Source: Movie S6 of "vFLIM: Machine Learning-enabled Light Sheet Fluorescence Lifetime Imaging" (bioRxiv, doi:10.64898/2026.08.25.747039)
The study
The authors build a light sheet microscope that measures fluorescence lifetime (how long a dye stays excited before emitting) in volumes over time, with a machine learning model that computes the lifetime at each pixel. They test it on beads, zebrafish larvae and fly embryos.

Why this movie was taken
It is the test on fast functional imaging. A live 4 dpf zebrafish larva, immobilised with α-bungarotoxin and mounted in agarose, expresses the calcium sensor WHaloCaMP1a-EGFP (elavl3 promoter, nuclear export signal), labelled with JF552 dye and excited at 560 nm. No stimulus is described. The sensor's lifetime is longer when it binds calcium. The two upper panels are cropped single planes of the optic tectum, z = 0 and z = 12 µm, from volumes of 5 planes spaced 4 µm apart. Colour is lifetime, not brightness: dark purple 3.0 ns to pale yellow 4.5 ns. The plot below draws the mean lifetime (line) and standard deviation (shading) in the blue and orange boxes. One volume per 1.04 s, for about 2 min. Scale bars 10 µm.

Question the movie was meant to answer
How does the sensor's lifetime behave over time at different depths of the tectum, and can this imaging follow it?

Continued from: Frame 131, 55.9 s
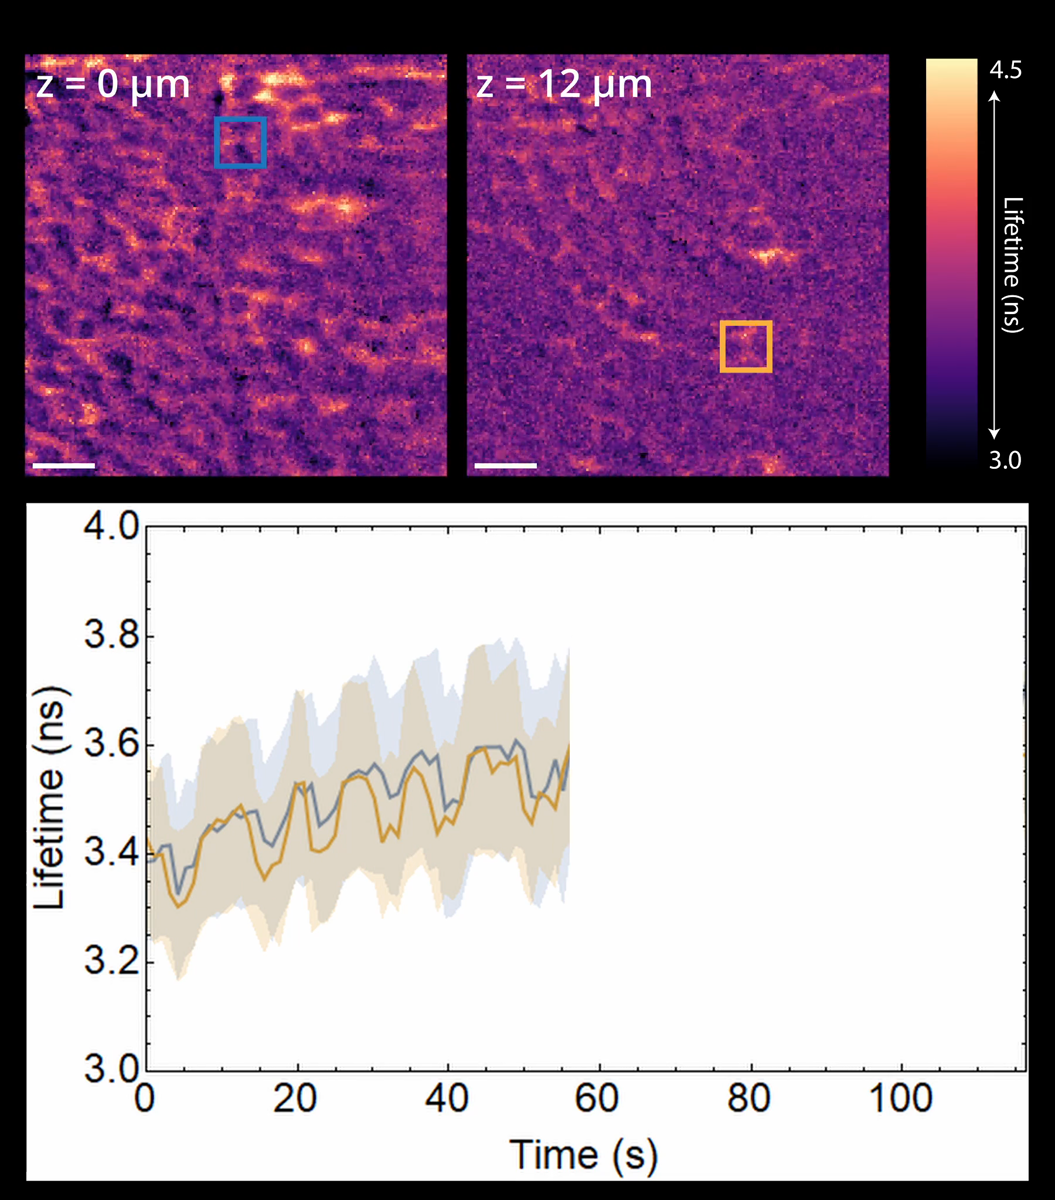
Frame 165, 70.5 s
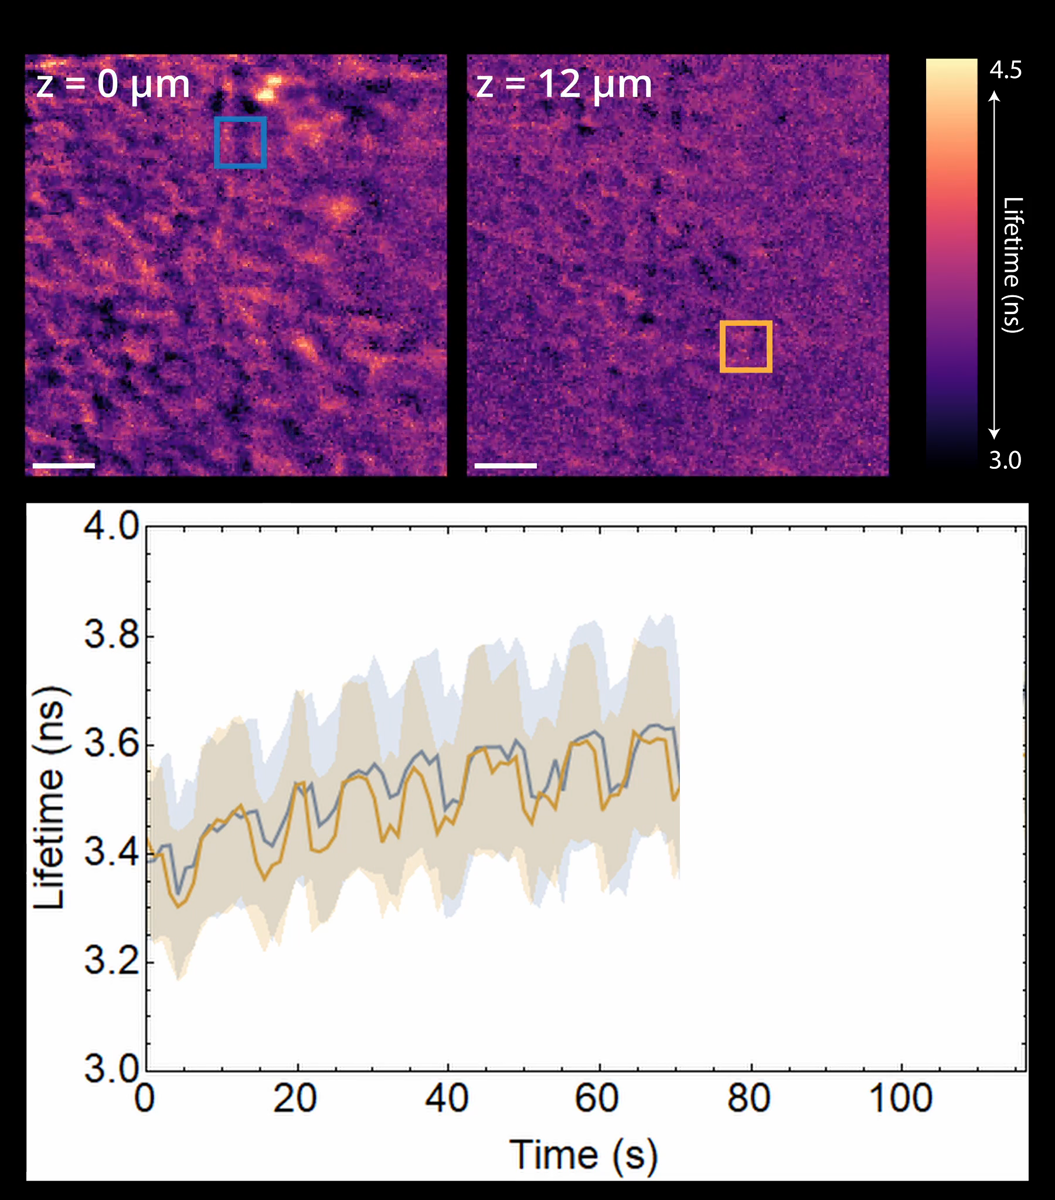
The tectal tissue goes through another full displacement and starts a second, while its neurons show no separable calcium transient. Near 60.6 s the 12 µm plane loses its streak and boxed structure while the surface outlines still hold. About one volume later the surface switches too, and both are back by 65.7 s. The next dip begins near 70 s in the same order, without the wobble I described near 54 s.

These dips start about 9-11 s apart, so the rhythm has slowed from the earlier 7-9 s rather than broken down. That still allows an aliased heartbeat whose rate drifts, but does not prove it.

When the original section returns, the same outlines reappear and the surface mean edges from about 3.62 to 3.64 ns, while recent troughs have risen by only about 0.02 ns. The climb therefore continues very slowly beneath the motion. The elongated patch reappears too, but slightly shorter in lifetime than in the previous hold, continuing the opposite trend. Sustained calcium elevation in the ordinary neurons, perhaps driven by the visible excitation light, remains possible, as do bleaching and measurement drift, but no single shared shift accounts for both trends.

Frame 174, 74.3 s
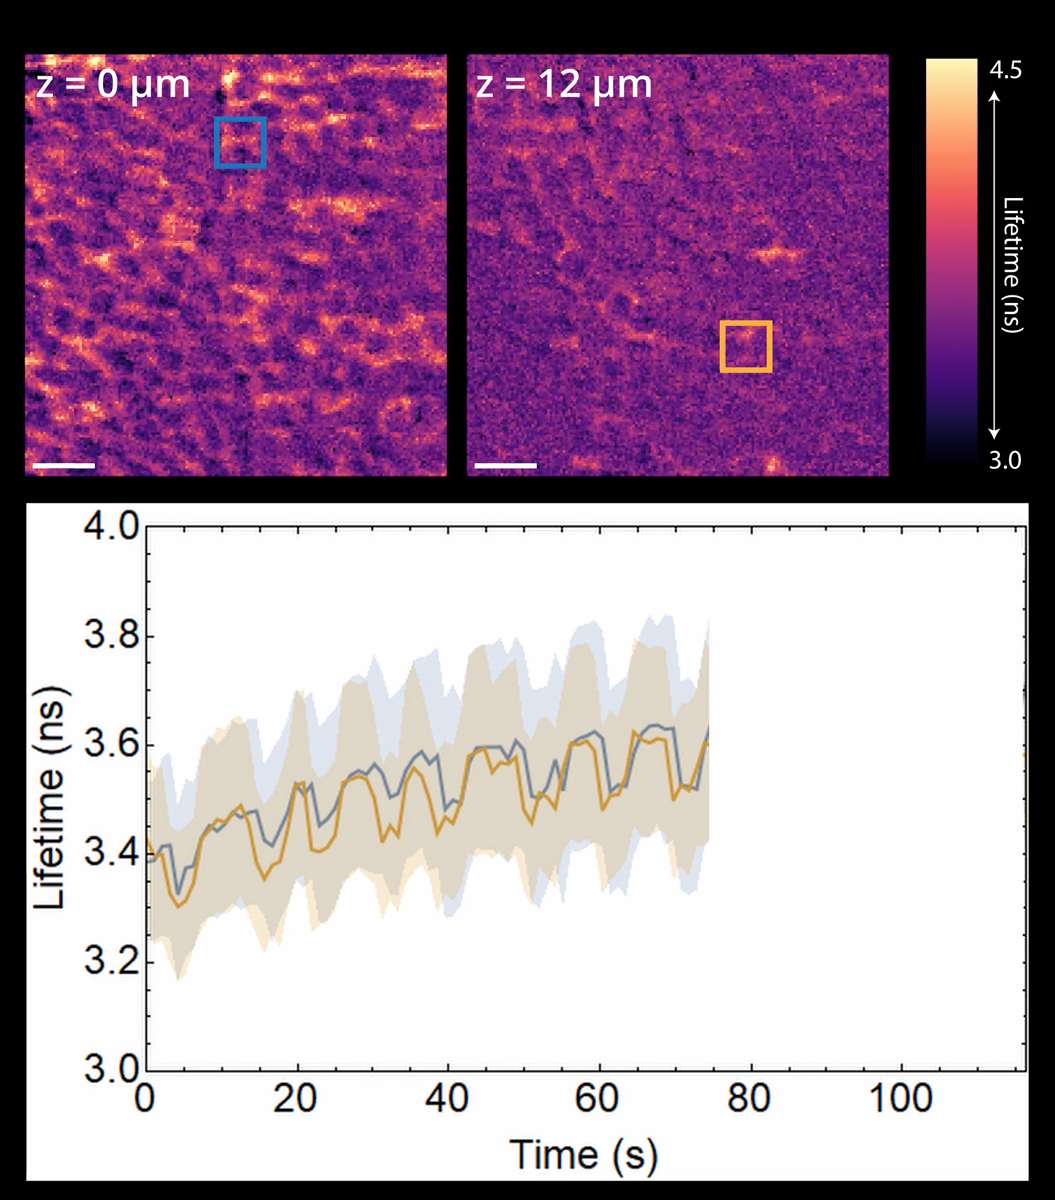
The tectal tissue completes this displacement in about 4 s and returns to its original section. The sudden lengthening of lifetime across the surface neurons is therefore better read as their cytoplasm coming back into the plane than as synchronous calcium entry. At 12 µm the streak begins to return faintly near 72 s and is clear by 73.9 s, while the surface still shows its displaced pattern with the compact long-lifetime spot. The surface then passes through a softened, intermediate pattern, and by 74.3 s its fine outlines and elongated patch are back. That intermediate pattern suggests the tissue slides through a range of depths, not between just two positions.

A calcium wave would lengthen lifetime within the same outlines; here the outlines themselves change. The returning means, about 3.63 ns at the surface and 3.60 ns deeper, do not exceed the previous peaks, so this cycle adds no clear evidence of further climb. No neuron shows a separable transient.

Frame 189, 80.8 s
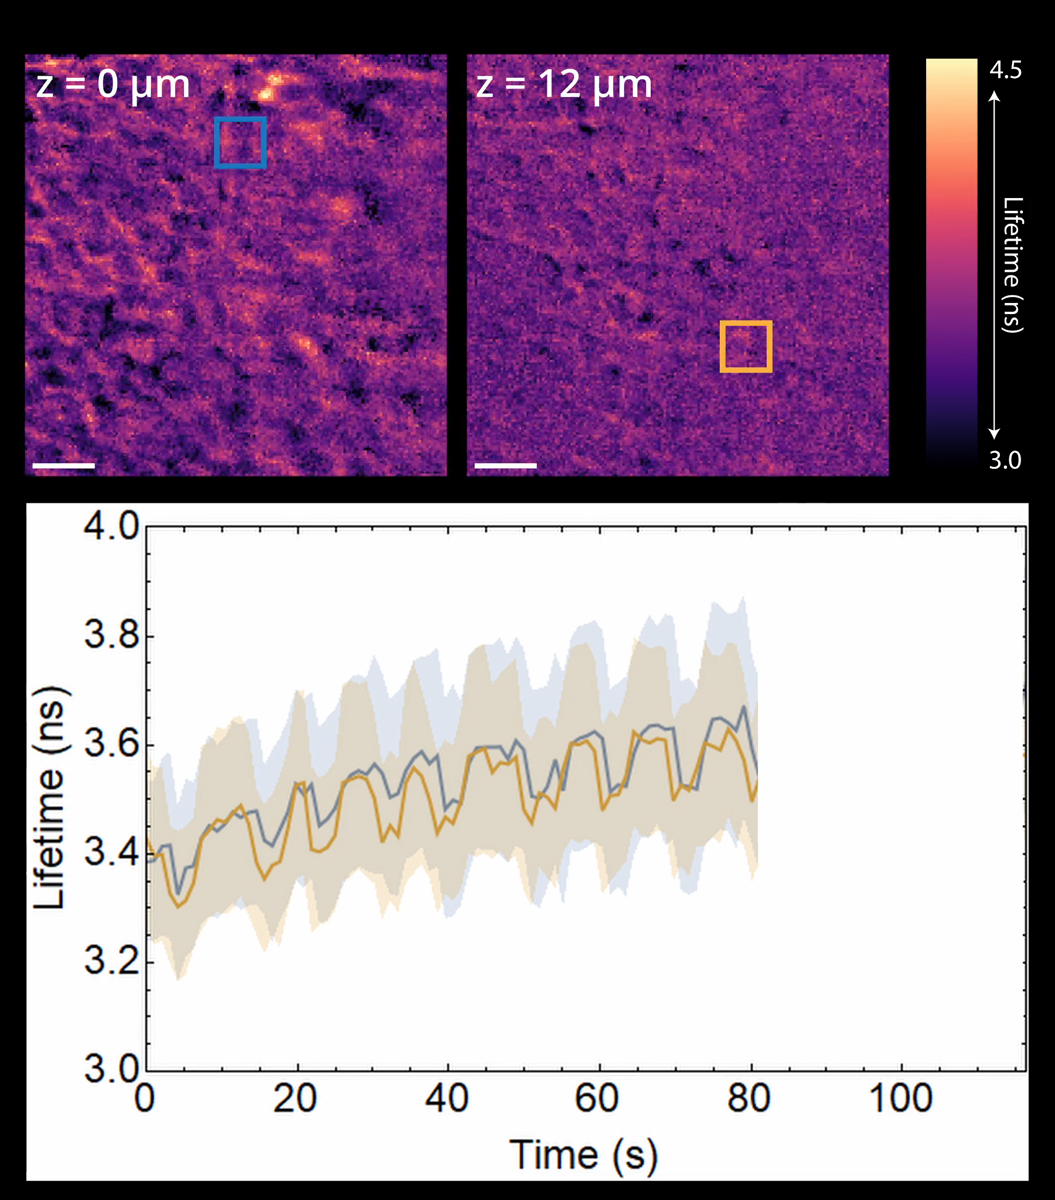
The tectal tissue holds its original section for about 4 s and then slides out of it again, so the fall in lifetime at the end is again probably displacement rather than calcium clearance. At 12 µm the streak is fading by 78.6 s and gone by 79.9 s. The surface cytoplasmic outlines soften at 79.9 s and give way to short-lifetime gaps and the compact spot by 80.8 s. This intermediate stage, previously seen on the return, now appears on the way out, supporting a continuous slide.

Just before leaving, the surface neurons reach their longest mean lifetime so far, about 3.67 ns, while the deeper trace is already falling. A brief calcium rise is possible, but similar surface peaks preceded the dips near 30 and 49 s, so the plane is probably crossing more sensor-rich cytoplasm.

The deeper region also peaks higher, near 3.63 ns. My statement that this cycle showed no further climb was therefore premature, although whether the climb is calcium or drift remains open.

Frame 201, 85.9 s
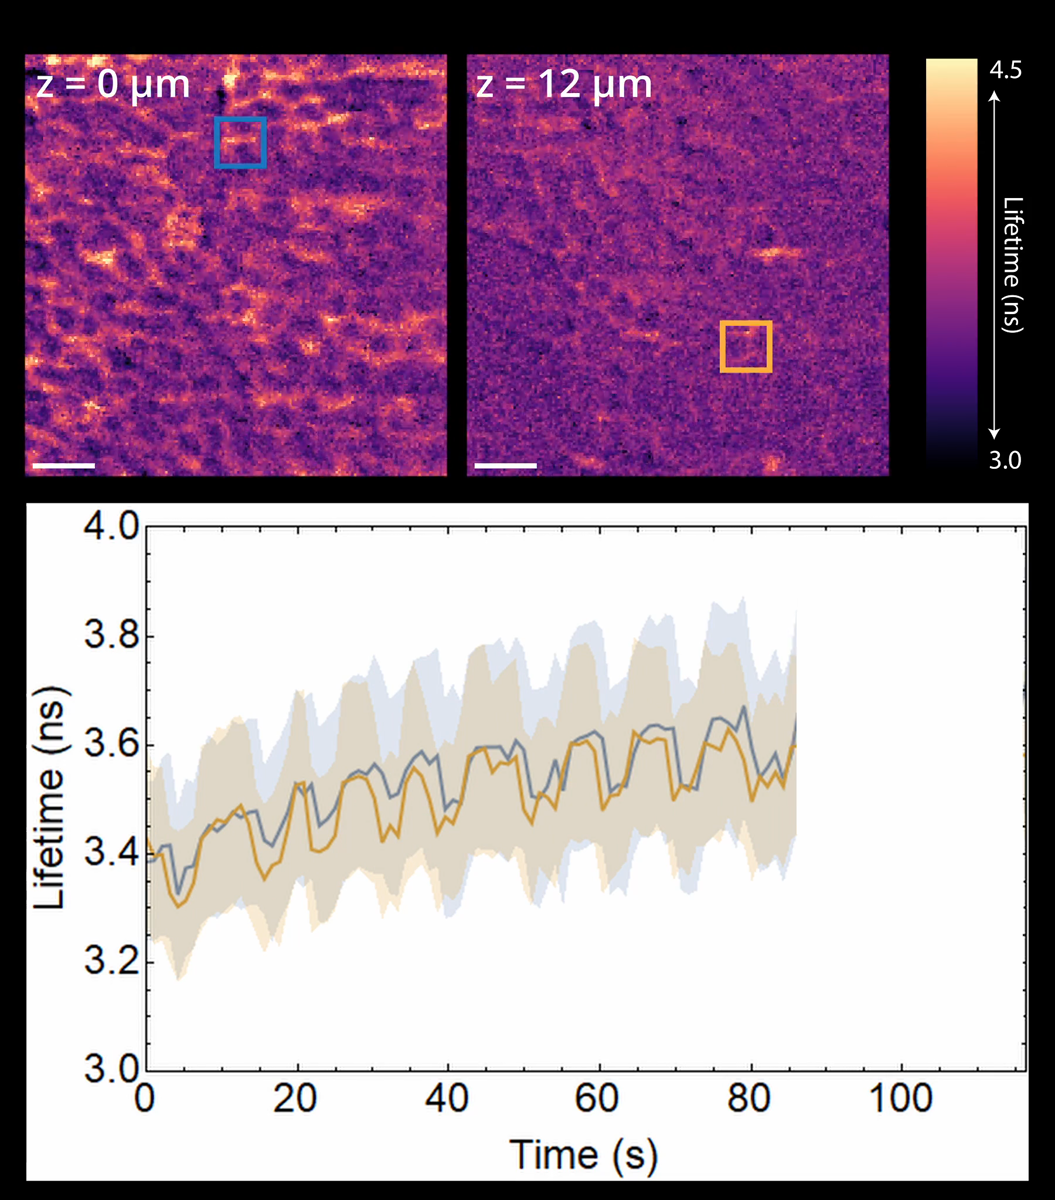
The tectal tissue stays displaced for about 5 s and then returns, so the final jump in surface lifetime again probably reflects cytoplasm re-entering the section rather than synchronous calcium entry. At 12 µm the streak is back by 85.1 s, while the surface still shows its compact long-lifetime spot. By 85.9 s the fine outlines and elongated patch have returned across the surface plane, within one volume and with no intermediate pattern caught.

While displaced, the surface neurons' short-lifetime gaps soften until 83.3 s, then deepen at 84.2 s. The deeper trace makes a small rise and fall at about the same time. Near 54 s the depths moved oppositely; this shared wobble of only a few hundredths of a nanosecond could be motion, measurement noise or a slight calcium change.

Surface returns are now about 9-12 s apart, so the rhythm remains loose. The surface reaches about 3.65 ns and the deeper region 3.60 ns, matching recent levels without further climb, and no neuron shows a separable transient.

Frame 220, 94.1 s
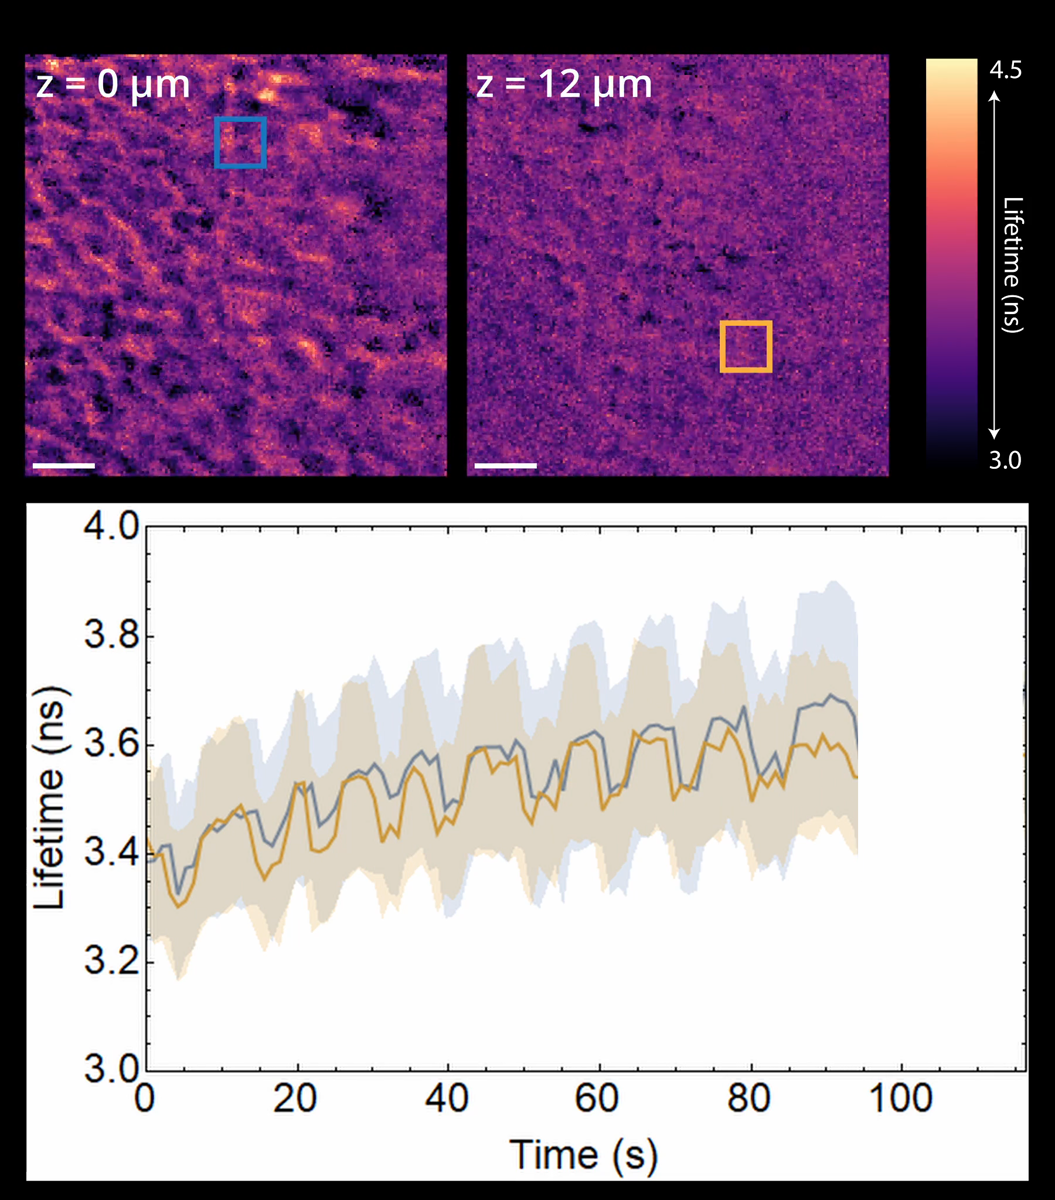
The tectal tissue holds its original section for about 7 s, longer than in recent cycles, then slides away again, so the final drop in lifetime is probably not calcium clearance. The hold is not perfectly still: near 91 s the surface short-lifetime gaps deepen and outlines weaken for one volume, then recover, while the 12 µm plane keeps its streak. At 12 µm the streak is gone by 92.8 s, while the surface neurons only soften. By 94.1 s their outlines have given way to short-lifetime gaps, and the rosette of ring-like outlines, which lies apart from the cluster that was brightest at the start, has disappeared.

During the hold, the boxed surface region reaches a new high near 3.69 ns, with a wider spread, while the deeper region stays near 3.60 ns. My suggestion that the climb had stopped was therefore premature for the surface. A drift common to both depths would not explain this split; a small local calcium rise, uneven bleaching or more sensor-rich cytoplasm in the box could. Short-lifetime gaps near the rosette darken beforehand, favouring a gradual shift, and no neuron shows a separable transient.

Surface departures are now about 13 s apart, so an aliased heartbeat would need further rate drift.

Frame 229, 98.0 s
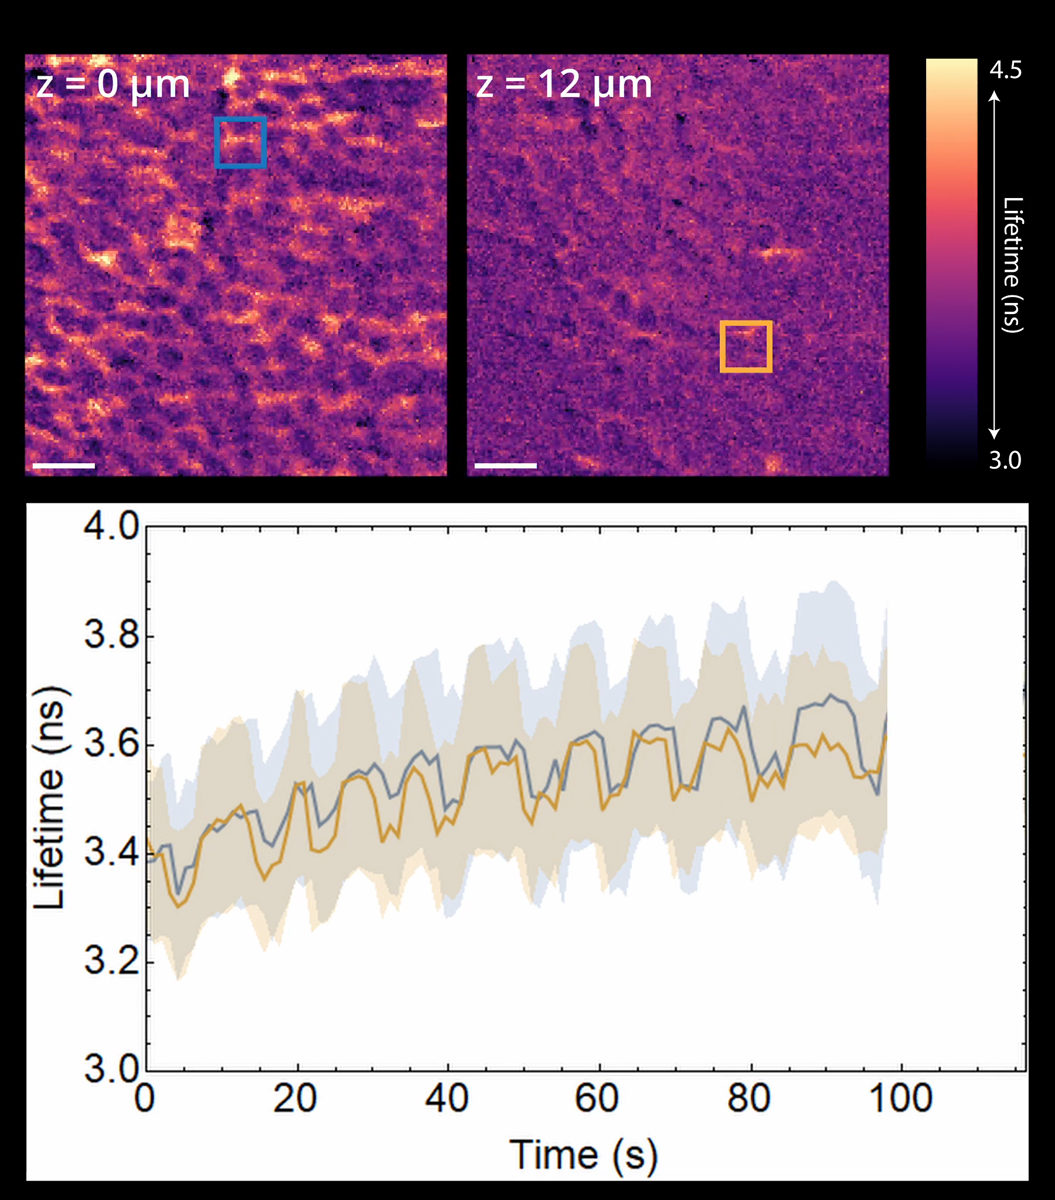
The tectal tissue keeps sliding for about 2 s after leaving its original section, then swings back, so the drop and rebound in surface lifetime probably trace motion rather than calcium clearance and a new burst of entry. The surface neurons' short-lifetime gaps deepen until 96.7 s as the surface mean falls to about 3.51 ns. At 12 µm the streak begins to return by 96.7 s, while the surface is still fully displaced. The surface passes through an intermediate pattern at 97.1 s, and by 98.0 s its fine cytoplasmic outlines, elongated patch and rosette are back where they lay in the previous hold.

Both regions rebound together, to about 3.66 ns at the surface and 3.62 ns deeper. The surface trough is slightly lower than in recent cycles, whereas the deeper trough, near 3.54 ns, is higher. Troughs therefore no longer rise together as I noted earlier, perhaps because each displacement exposes a different mix of cytoplasm and weakly labelled tissue. No neuron shows a separable calcium transient.

